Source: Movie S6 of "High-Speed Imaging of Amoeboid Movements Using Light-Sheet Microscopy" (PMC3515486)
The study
The authors build a light-sheet microscope (ezDSLM) from the illumination optics of a confocal microscope. The light-sheet and detection objective are scanned while the specimen stays still. They use it to film living Amoeba proteus on a glass surface in KCM medium.

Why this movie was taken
It is a time-lapse three-dimensional computer-graphics view of freely moving amoebae, with no treatment other than staining. The only label is the lipophilic dye DiI, on the plasmalemma (the layered cell surface including the plasma membrane). The stacks were rendered with 4D2U, software made for astronomy. The paper does not explain the white-yellow and blue tones or the checkered floor; they are probably rendering choices. Single panel; the virtual viewpoint differs between the first and last frames, so apparent motion may partly be camera motion. Straight cut faces may be edges of the imaged volume. Typical settings: 40 optical slices/s, 2.48 µm apart, about 2.5 s per 100-slice stack; this movie's own timing is not stated. No clock or scale bar.

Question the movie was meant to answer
How do the shape and surface membrane of a moving amoeba look in three dimensions, and do they change over time?

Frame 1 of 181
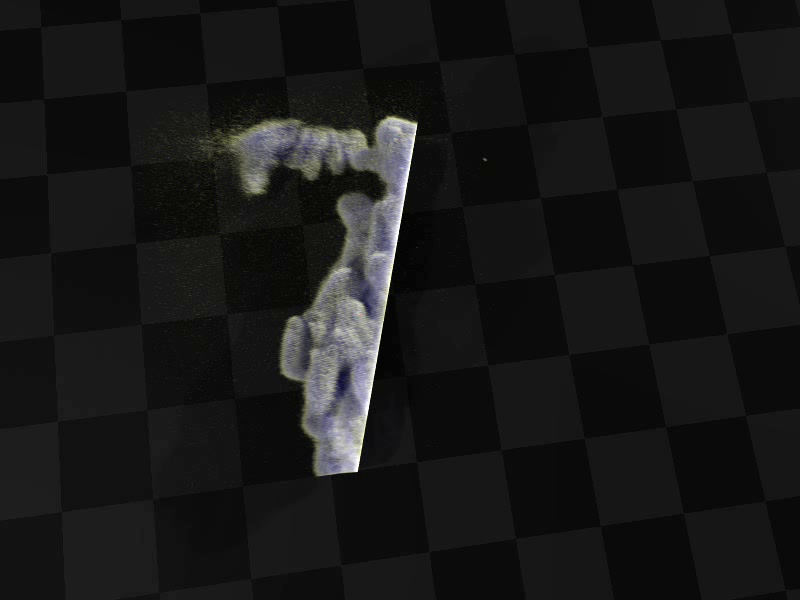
Amoeba proteus is a giant single cell that crawls by pushing out pseudopods. Known work describes a fluid endoplasm streaming inside a stiffer, actin-rich ectoplasmic cortex; myosin-driven contraction of that cortex is widely thought to supply the pressure, with sol-gel conversion at the pseudopod tips and in the rear. DiI shows none of this machinery directly. It marks the plasmalemma, so what we can follow is the cell's outer skin: where it extends, folds and retracts, and whether its relief changes as an untreated amoeba moves freely.

At the start the amoeba is polypodial rather than drawn out into a single advancing tube. Blunt, round-ended lobes, the shape expected of lobopodia, overlap along the thicker body, and grooves between them suggest surface held in folds, probably a membrane reserve that can unfold as pseudopods grow. A long arm joined to the body by a narrow neck carries a row of short knobs and cross-furrows; it could be a wrinkled, retracting pseudopod or tail, or one starting side branches. One still frame cannot tell which lobes are growing. The flat face is probably where the imaged volume ends, so part of the amoeba is missing, and a second cell in contact cannot be excluded.

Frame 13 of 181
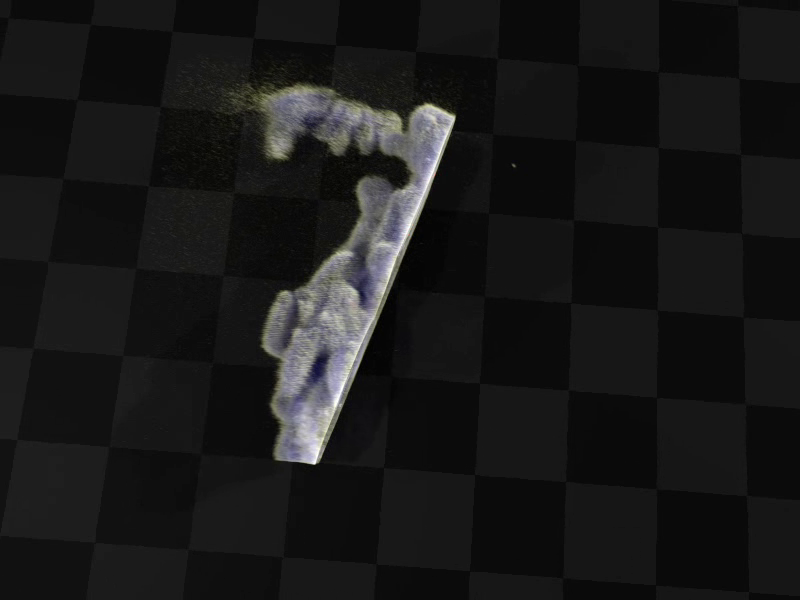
The amoeba shows no clear crawling or reshaping over this interval. Its lobes, the grooves between them, the narrow neck and the knobs along the arm all keep their arrangement while the cell and floor turn together, so the apparent swing is the virtual camera moving. No pseudopod can be called advancing or retracting, and the DiI-marked folds neither open nor deepen beyond what the new angle explains.

In other work, A. proteus pseudopods typically advance a few micrometres per second. If each frame were a new stack taken at about 2.5 s, a growing lobe should have lengthened noticeably by now. Either very little real time has passed, perhaps with one stack shown from changing angles, or the cell is pausing; the timing is not given, so this stillness is not evidence of a stalled cortex. The flat side now shows as a straight, planar face, strengthening the reading that the imaged volume cuts through the amoeba there.

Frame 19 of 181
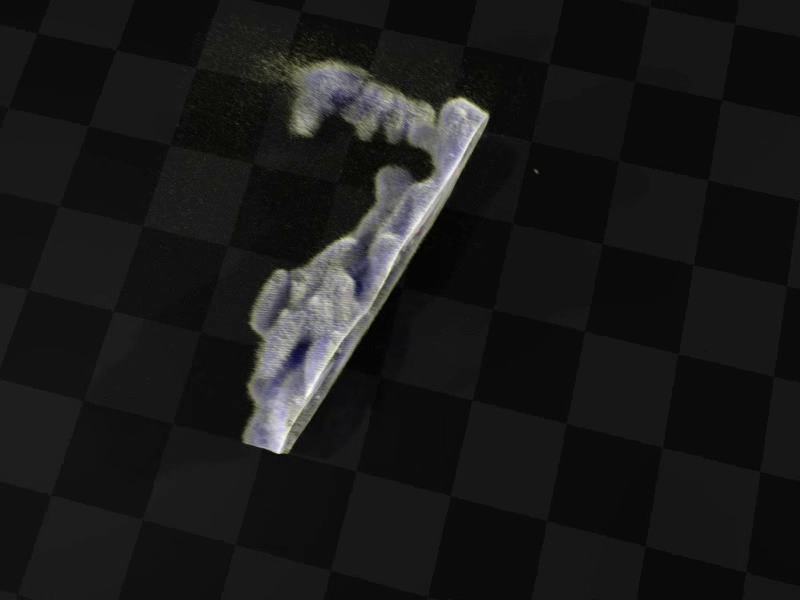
The amoeba again holds its shape: the side lobe, the deep grooves, the narrow neck and the knobs along the arm keep their mutual arrangement while cell and floor swing together. No pseudopod advances or retracts measurably, and no DiI-marked fold opens, so this interval still cannot tell a growing arm from a retracting one.

The turning view does bring more of the flat side into sight, and it adds some anatomy. Its upper edge rises and falls with the lobes that meet it, as expected if the volume boundary slices through a cell that continues beyond, rather than the amoeba flattening itself there. The exposed face is duller than its bright rim. That would fit dye concentrated in the plasmalemma around a weakly stained cytoplasm, but rendered lighting could do the same. The lobes stand out in relief from the thicker body, so the grooves are probably real infoldings or gaps between pseudopods.

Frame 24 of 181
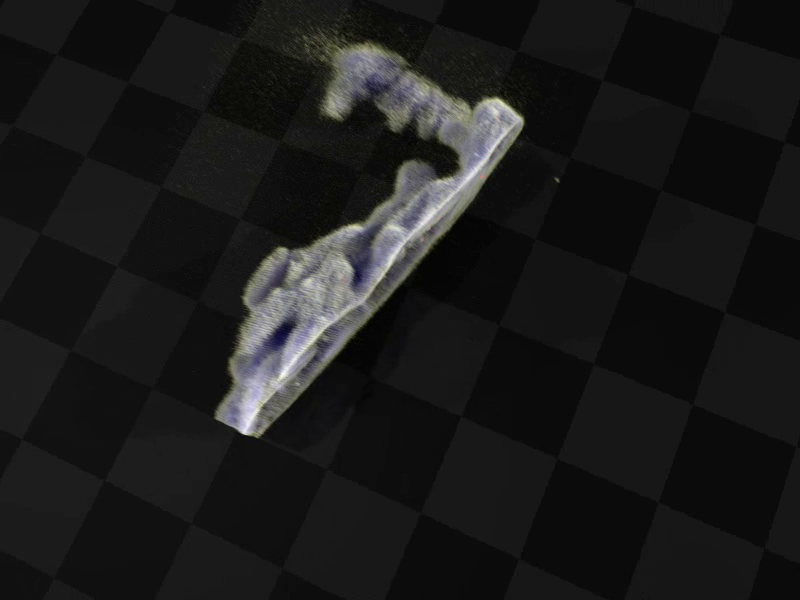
The amoeba still shows no reshaping of its own. The side lobe, the two deep grooves, the rounded knob facing the arm and the arm's row of knobs keep their spacing and outlines while cell and floor turn together smoothly. No lobe lengthens and no DiI-marked fold opens, so the direction of crawling remains unknown.

The steeper view of the flat side works rather like a section through the cell. Its profile is tallest where lobes meet it and dips between them, where the body is thinner, so the relief comes from the thickness of the cell and not just from surface shading. The face is now seen as a dull, unevenly dark band between a bright upper rim and a fainter lower edge. That fits DiI held mainly in the plasmalemma on the upper and glass-facing sides, with weakly stained cytoplasm between. The dark patches could be vacuoles or unstained endoplasm, but lighting on the cut face could also produce them.

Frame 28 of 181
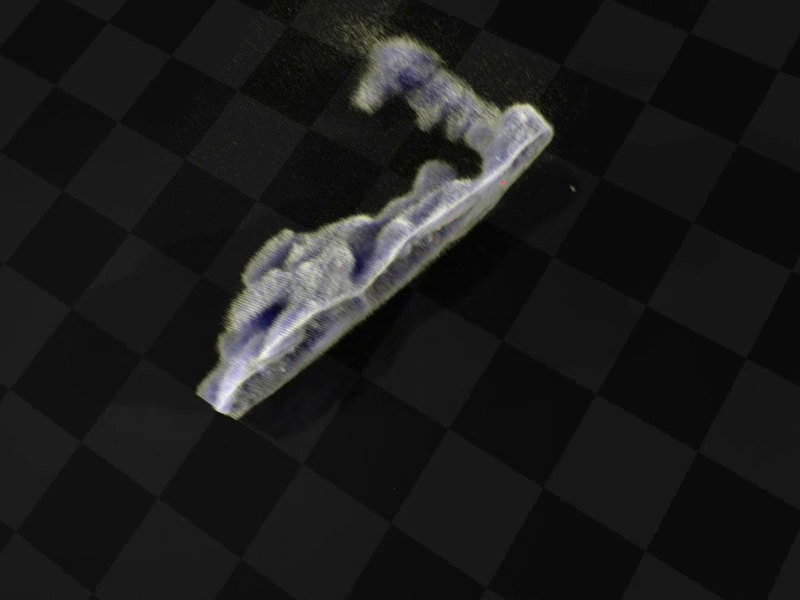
The amoeba still shows no movement of its own. The lobes, grooves, narrow neck and arm knobs keep their arrangement as cell and floor swing together, and the cut face widens only because the view turns toward it.

That wider face gives a small test of the interior. A few intense specks near its upper rim, toward the neck, stay fixed relative to the neighbouring lobes. If they are stained vesicles or granules, flowing endoplasm should have carried them along or out of the plane, since streaming in *A. proteus* is typically at least as fast as pseudopod advance. Their stillness favours one stack shown from changing angles, although they could lie in stationary cortex or be rendering artefacts.

Where the upper rim dips between lobes, a short pale line runs down into the face. It may be a plasmalemma fold cut across, or the contact between two lobes or cells; an edge in the rendering is also possible.

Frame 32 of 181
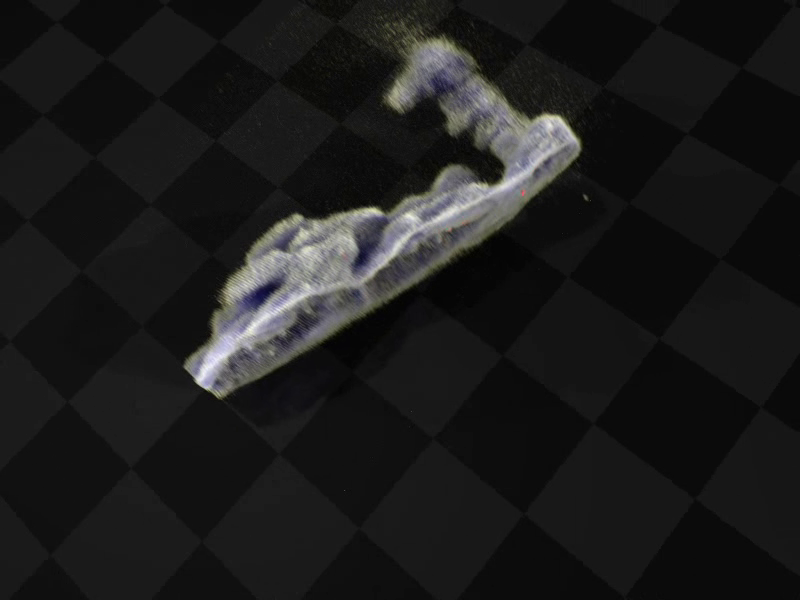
The amoeba still neither crawls nor reshapes. Its lobes, grooves, neck and arm knobs keep their arrangement while cell and floor turn together, and the specks on the cut face stay beside the same lobes. This adds no evidence of pseudopod growth, cortical contraction or endoplasmic streaming, and again fits one stack seen from changing angles.

The more open view of the face helps with the pale line below the dip between lobes. It stays at the same place as the angle changes and now reads as a short stripe crossing much of the face, with dull, patchy material on both sides. That makes a passing lighting effect less likely. A sheet of DiI-stained plasmalemma cut across would look like this, either a deep infolding or two surfaces pressed together. If the stripe reaches the glass side, two lobes, or even two amoebae, could be meeting there, but its lower end is too faint to decide.

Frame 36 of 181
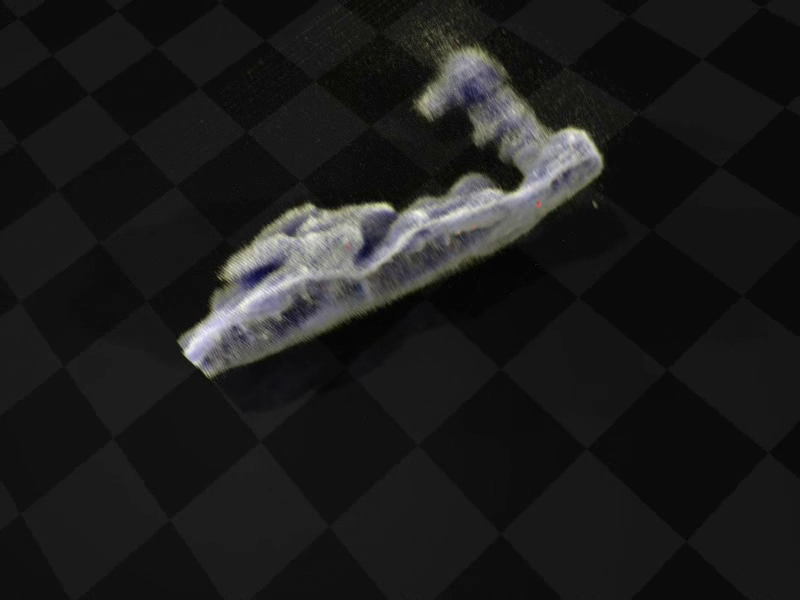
The amoeba still shows no movement of its own. Its lobes, grooves, neck and arm knobs, and the stripe and specks on the cut face, keep their places while cell and floor turn together, so again no pseudopod growth, cortical contraction or streaming can be read.

The stripe now appears to run from the dip between lobes down to the paler band along the glass side. That slightly favours plasmalemma spanning most of the cell's thickness there, as where two lobes or two amoebae press together, over a shallow fold, though its lower end still blends into the band. On the side away from the arm, the face has a smooth, pale, lens-shaped area under the upper rim and darker mottling below. This may be a lobe cut obliquely above weakly stained cytoplasm; DiI alone cannot identify organelles. The fine, regular hatching on the lobe edges probably comes from slice spacing, so it should not be counted as membrane wrinkling.

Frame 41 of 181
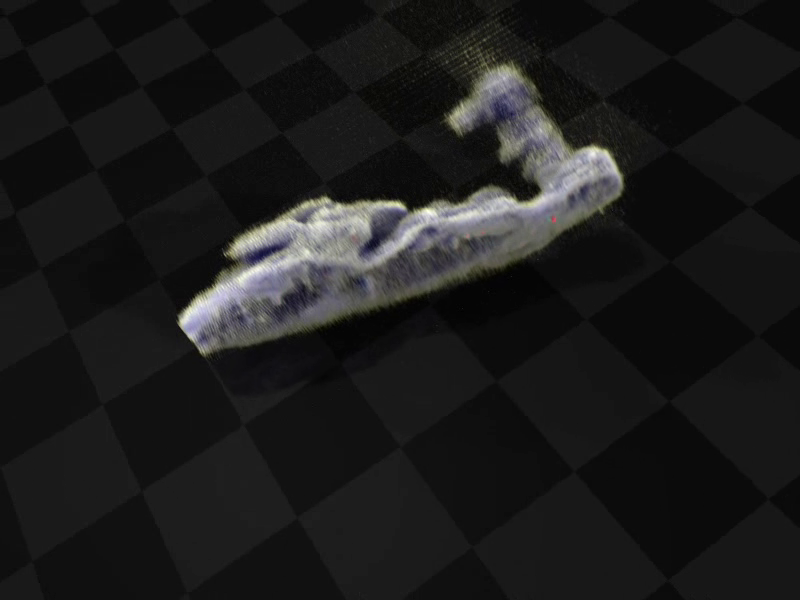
The amoeba still does not crawl or reshape. Its lobes, grooves, neck and arm knobs keep their arrangement as cell and floor turn together, and the small mounds near the neck sink behind the body only because the view is lower. Pseudopod growth, cortical contraction and streaming remain unreadable.

The more face-on view shows two textures along the amoeba's cut side. Toward the neck, the mottled face gives way to a smoother, paler area. Seen from above, the whole side was one straight edge through the neck to the blunt corner, so this part of the cell also reaches the volume boundary. It may be plasmalemma or cortex that the boundary only grazes, where the mottled face cuts deeper into cytoplasm. At the opposite end, the body stops at a short, straight facet, which suggests that a second volume boundary cuts it there, so that end should not be read as a pseudopod tip or a tail. The pale, lens-shaped area has a ragged lower border with short points reaching into the darker mottling. These may be plasmalemma folds cut obliquely, though uneven staining or rendering could look similar.

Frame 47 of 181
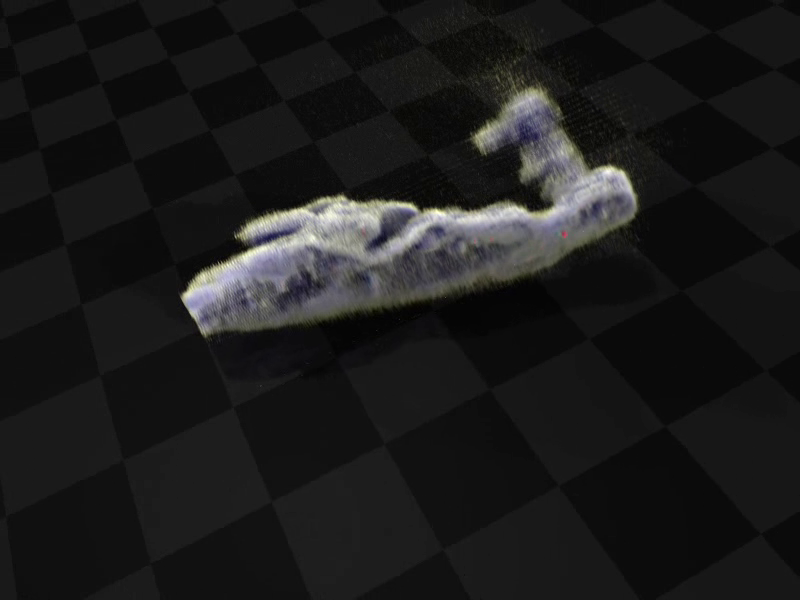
The amoeba still shows no crawling or reshaping. Its lobes, grooves, neck and arm knobs keep their arrangement as the view drops, and the intense speck on the smooth side by the neck stays put. Pseudopod growth and cortical contraction remain unreadable.

The lower view contrasts the cell's two sides. The upper contour rises and dips with the lobes, while the lower edge runs nearly straight. An amoeba resting on glass could look like this, although *A. proteus* often touches its substrate only at scattered points in other work, so the straight edge could instead be the bottom of the imaged volume. The floor is drawn, so its distance from the cell says nothing about adhesion.

Under the upper rim, between the stripe and the neck, a small dark hollow and a few rounded bumps keep their places. They may be plasmalemma pockets or vacuoles opened by the cut; DiI cannot separate these. Similar dark pits mark the side of the blunt corner where the arm joins, perhaps surface dimples or another cut area.

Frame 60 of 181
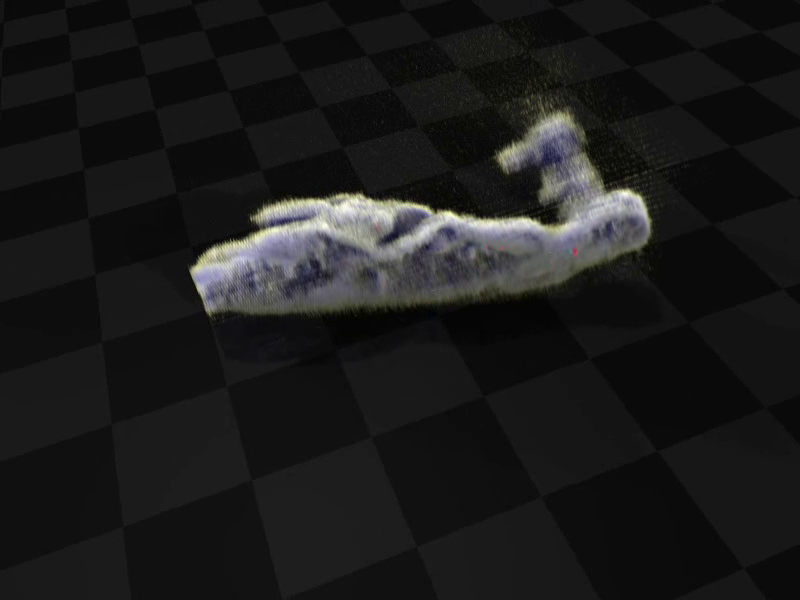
The amoeba still shows no crawling or reshaping. Its lobes, grooves, neck and arm knobs keep their arrangement while the view drops and turns, and the arm looks shorter only because it is foreshortened behind the blunt corner. With no independent displacement of any lobe, pseudopod growth, cortical contraction and streaming remain unreadable.

Seen from lower down, the side near the neck shows a smooth, elongated swelling outlined by a shallow furrow, next to the dark hollow. It may be a low lobe or a broad fold of DiI-stained plasmalemma, which would mean the relief continues down the flank and is not confined to the top. The lower edge stays straight under the mottled face but rises toward the blunt corner. Seen from above, that corner reached the same straight boundary as the rest of the side, so the body as a whole is not simply turning away there. Its underside is probably raised off the glass or undercut at this end, but weak staining low in the cell could look similar, so this does not establish detachment.

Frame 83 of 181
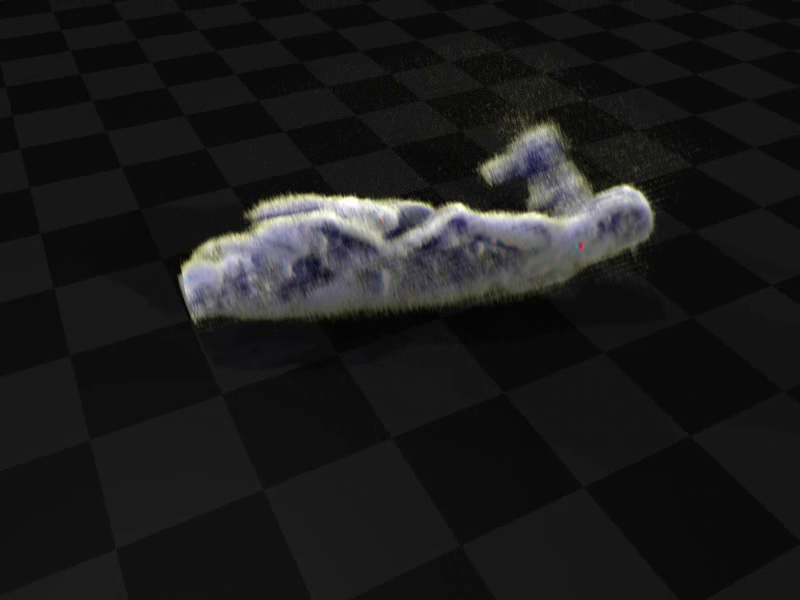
The amoeba still shows no crawling or reshaping of its own. Its lobes, the deep groove, the smooth flank swelling and the arm's side knob keep their arrangement as the view drops, and the gap between arm and body narrows only by foreshortening. No pseudopod is advancing or retracting measurably, so cortical contraction and endoplasmic streaming remain unreadable.

The stripe and the intense specks keep their places, but their edges split into differently tinted fringes. A single dye such as DiI should not do this by itself, so image processing probably contributes. That weakens my earlier readings of the stripe as cut plasmalemma and the specks as possible vesicles, and the specks' stillness is poor evidence about streaming. The grooves and lobes, which show consistent relief from many angles, remain the sounder evidence for a deeply folded surface.

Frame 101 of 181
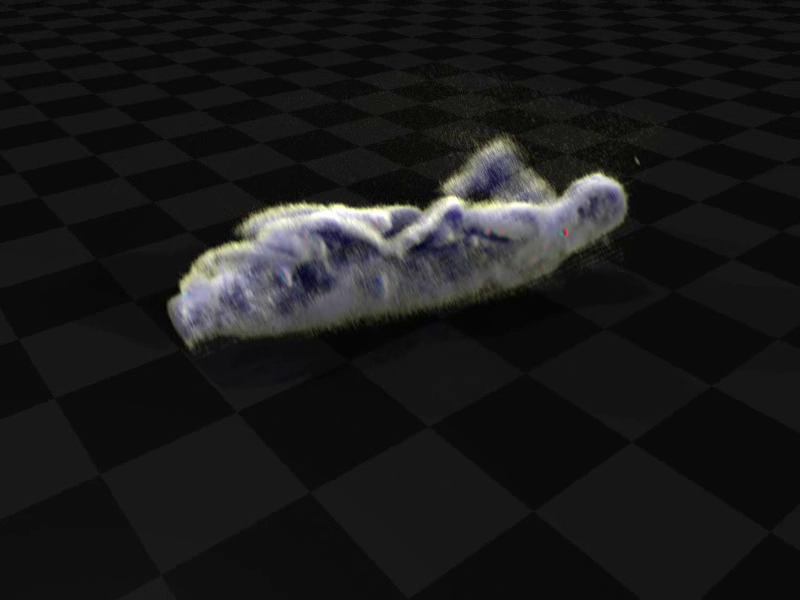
The amoeba still shows no crawling or reshaping. Its lobes, the zigzag groove along the upper rim, the flank swelling and the arm keep their arrangement as the view drops and turns smoothly with the floor. The arm's side knob slips behind the body rim, so the narrowing gap is overlap in the line of sight, not a pseudopod retracting or touching the body. Growth, cortical contraction and streaming remain unreadable.

The new angle shows the blunt corner more nearly end-on. A smoothly rounded, bright rim encloses several dark pits. From above, this corner shared the straight boundary of the whole side, so it is probably a lobe cut across, with strongly stained plasmalemma as the rim around weakly stained cytoplasm or vacuoles. Dimples in an intact surface are less likely. The dark hollow under the flank swelling now reads as a narrow slit running along its lower border, consistent with a fold tucked beneath a low lobe. It becomes clearer gradually as the view turns, so the membrane is not visibly folding further.

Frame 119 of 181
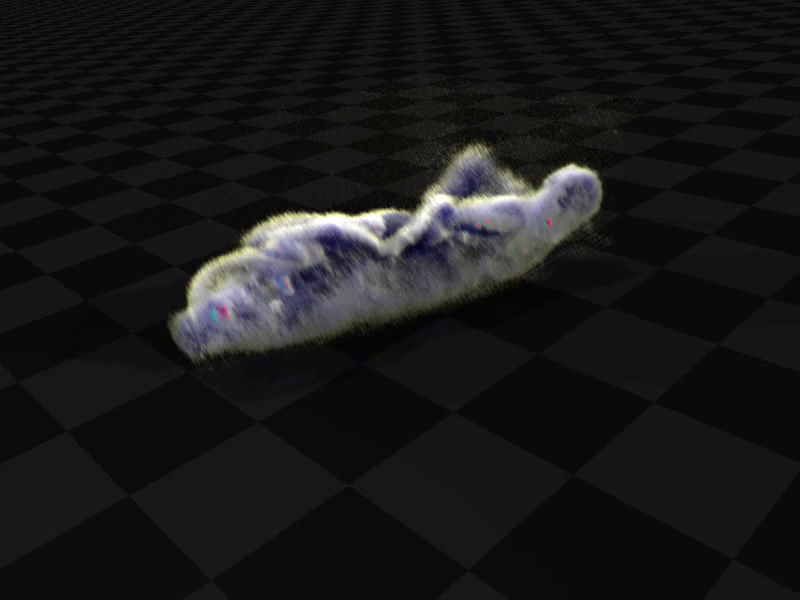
The amoeba itself finally changes, and the change is sudden. Its shape holds until just before this frame. Then the lobe beside the cut far end takes on a fuller, rounder, more upright dome, while the mottling on the neighbouring cut face rearranges. Several dark patches there shrink or shift, the small pale-edged spot below the dip between lobes disappears, and an intense speck appears near the far end. At the opposite end, the blunt corner draws slightly inward. The view stops turning at this same step, so camera motion cannot explain any of this; a new stack has probably been loaded, supporting the idea that the earlier stillness was one time point.

The zigzag groove, the flank slit and its specks and the neck side stay nearly the same. The domed lobe probably filled with cytoplasm or shifted across the volume boundary. Streaming endoplasm driven by cortical contraction could do both, but DiI shows neither flow nor force. The fringed speck may be a processing artefact. One step cannot establish a crawling direction, although an inward-moving corner opposite a filling lobe would fit movement away from the arm.

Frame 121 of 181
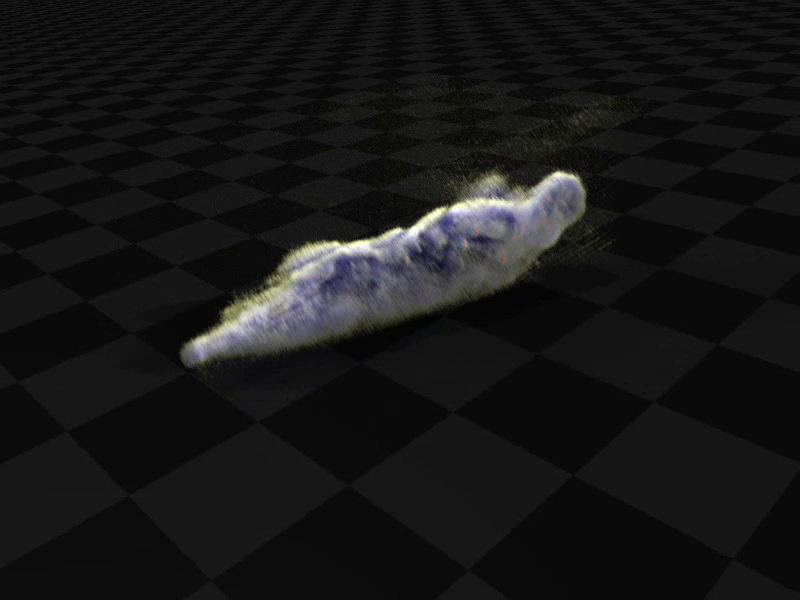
The amoeba takes one believable step and then changes too much to be believed. First, the mottling near the far end rearranges, the domed lobe lowers slightly and the blunt end draws clearly inward, while the lower edge hardly moves. This continues the changes of the last step and fits a rear beginning to retract, probably by cortical contraction.

In the next single frame, the dome collapses into a low taper with a small rounded tip, the deep zigzag fold flattens into a gently stepped ridge, and the arm's peak behind the body shrinks to a bump. The blunt end and the lower edge stay almost where they were. If cytoplasm had left these lobes, a pseudopod should have swelled or the cell should have shifted bodily, and neither is seen. The loss of height also takes in the arm, beyond the lobes that would have to drain together. The upper part of the specimen was more likely missing or misplaced in this stack. The flank slit persists. The lost fold should therefore not be counted as membrane unfolding or being internalised.

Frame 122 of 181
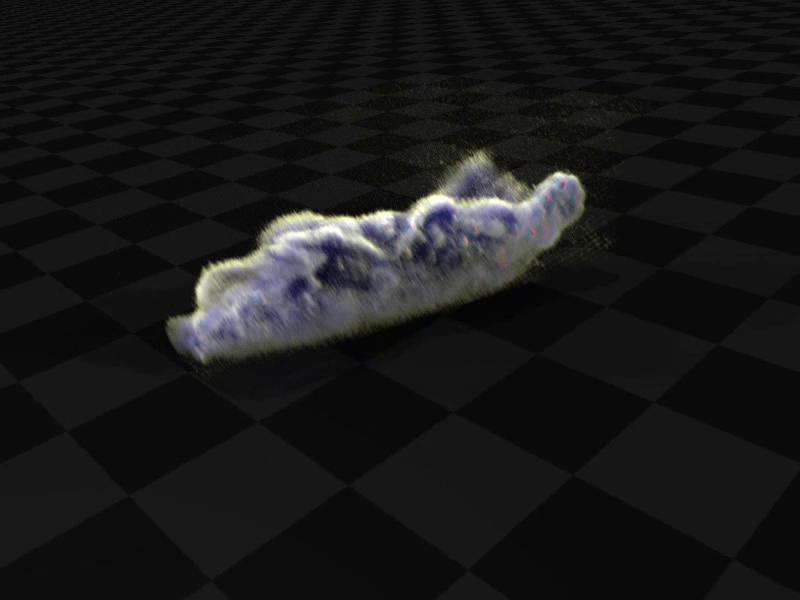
The amoeba is broad and lobed again after one frame, so the low, tapered form did not last. The upper rim rises along much of the body: a rounded dome stands again beside the far end, the deep fold and its shadowed hollows reopen mid-body, and the arm's peak behind the body is tall. The lower edge and blunt end barely move, and the far end becomes a short, blunt stub instead of a narrow tip. The upper outline returns almost exactly to the one before the collapse.

Pressure from cortical contraction could refill lobes with endoplasm, but it would not restore so many lobes, and the arm, to their former outlines in one step. The collapse was most likely a single faulty stack, so it says nothing about cytoplasmic flow or folding. Compared with the frame before it, the real changes are small: the blunt end is slightly farther inward, and the mid-body hollows and mottling have rearranged. The extra fringed specks are probably processing artefacts.

